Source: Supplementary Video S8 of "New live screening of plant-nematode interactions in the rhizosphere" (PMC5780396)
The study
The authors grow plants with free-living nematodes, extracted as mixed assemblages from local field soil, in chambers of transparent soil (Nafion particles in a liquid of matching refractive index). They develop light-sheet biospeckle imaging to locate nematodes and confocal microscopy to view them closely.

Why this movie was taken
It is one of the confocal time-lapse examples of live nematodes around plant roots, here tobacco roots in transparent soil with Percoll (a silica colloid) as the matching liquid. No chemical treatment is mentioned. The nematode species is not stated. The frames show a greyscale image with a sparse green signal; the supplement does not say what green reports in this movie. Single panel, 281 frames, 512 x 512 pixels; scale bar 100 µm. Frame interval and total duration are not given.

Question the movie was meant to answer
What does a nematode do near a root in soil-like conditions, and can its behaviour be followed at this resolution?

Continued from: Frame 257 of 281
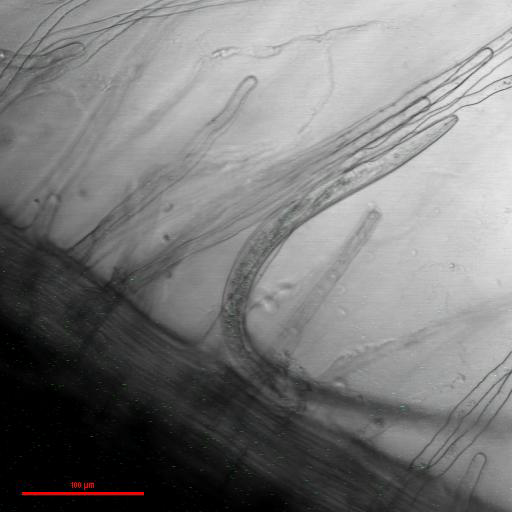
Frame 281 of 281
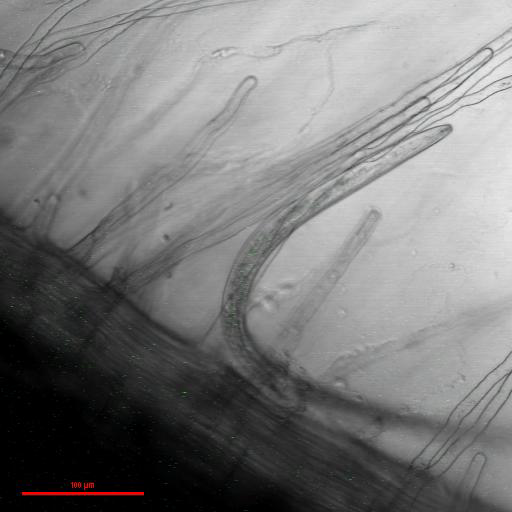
The nematode ends the movie in slow adjustment after its last sweep, keeping the root-side bend while both ends change. The hidden limb settles closer to the root, by about 4 µm near the bend and 8 µm farther along, mostly by frame 261, and the long hair beneath it shifts about 2 µm the same way. The tip eases back slightly, then turns off the hairs at about frames 275–277, ending about 10 µm from its start. The foremost gut granules stay within about a micrometre throughout, so the worm is not sliding back; the change is local, probably bending, slight shortening or tilt near the tip.

At frames 218 and 253 a limb swing toward the root came with tipward sliding; here the same swing comes with none, so the two are often but not always linked.

The dark mark inside the tip sharpens again without resolving a mouth. Over the movie, holds, reorientation and short slides in both directions fit local exploration from a root-side base by an end that is very probably the head. Posture can be followed at this resolution, and one root hair is displaced as the worm moves. Feeding and firm bracing on hairs remain undemonstrated.

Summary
The nematode works as a pressurised tube: body-wall muscles bend it against internal pressure and a flexible cuticle. Beside a tobacco root, it held a persistent bend near the root while its free end, very probably the head, explored the space among the root hairs. The timing is in frames because the interval is unknown.

Two rapid sweeps, around frames 12–14 and 18–20, carried the free end toward the root-hair bundle; in the second, the hidden limb along the root moved one frame before the free end. The terminal curve then reversed by frame 55, held with very slow tipward creep to about frame 102, and reversed again by frame 125. Slow reaching followed by frame 163, then tip-first creep to about frame 181. The body slipped back by frame 209, mostly in the last two frames, before a sweep at frame 210. Short slides forward and back came at frames 218 and 228, a sudden tip-first advance began at frame 241 and continued to 248, and a small forward stroke at 253 preceded the last sweep at 257. The tip turned back modestly around frames 275–277.

The root-side bend probably served as a movable base, with muscles near the tip acting partly independently and muscles beyond the bend helping to position the free end. No sustained crawling wave was seen.

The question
The movie answers this partly. Near the root, this nematode alternated holds, rapid swings, fine tip steering and short slides in both directions, which fits local exploration. Frames 12–14, 20, 55, 210 and 257 show reorientation; frames 181–198 and 241–248 best show tip-first sliding, because internal landmarks advance together past a held bend.

Its posture could be followed clearly, and gut granules and a compact internal spot could often be tracked. The worm also moved the plant: one long hair emerging from beneath its root-side limb shifted by up to about 5 µm and changed focus in step with its sweeps, while other hairs stayed fixed. Whether the body pushed that hair directly or through the medium is not resolved. Roll and depth changes limited internal detail, and the hidden limb stayed blurred. Feeding, bracing on the bundle hairs and attraction to the root are not shown. Without a frame interval, speeds cannot be given, and one worm cannot represent the assemblage.

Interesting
First, the hidden limb often moved with the free end: it swung before the sweep at frame 20, outward as the body slipped back at 208 and 228, and inward as it advanced at 218 and 253. Advances at 163–181 and 241–245 broke this pattern. The coupling could be active drive from behind the bend, or passive sliding of a stiff tube past a contact. I am confident of the paired movements, not their cause. Timed volumetric imaging with muscle calcium reporters in a tractable species, with and without root hairs, could test it.

Second, the free end carries a bulb-like structure with a dark centre about 50 µm behind the tip and, near frame 242, a fine axial line ending in a knob about 11 µm back. This fits a pharyngeal median bulb with valve plates, as in soil aphelenchids (PMC11206008), and either a narrow mouth tube or a short stylet. I am fairly confident of a head but not of the feeding type; a higher-resolution image would decide it. The weak green signal follows the gut and could be autofluorescence or ingested material; spectral imaging of starved and fed worms could separate these.

Third, the displaced long hair contrasts with the short hair and the bundle, which did not bend despite overlapping passages of the worm. The worm may have passed those at another depth, or they may be stiffer. Timed z-stacks with worm-free controls would distinguish these and show how much force a nematode puts on a hair.

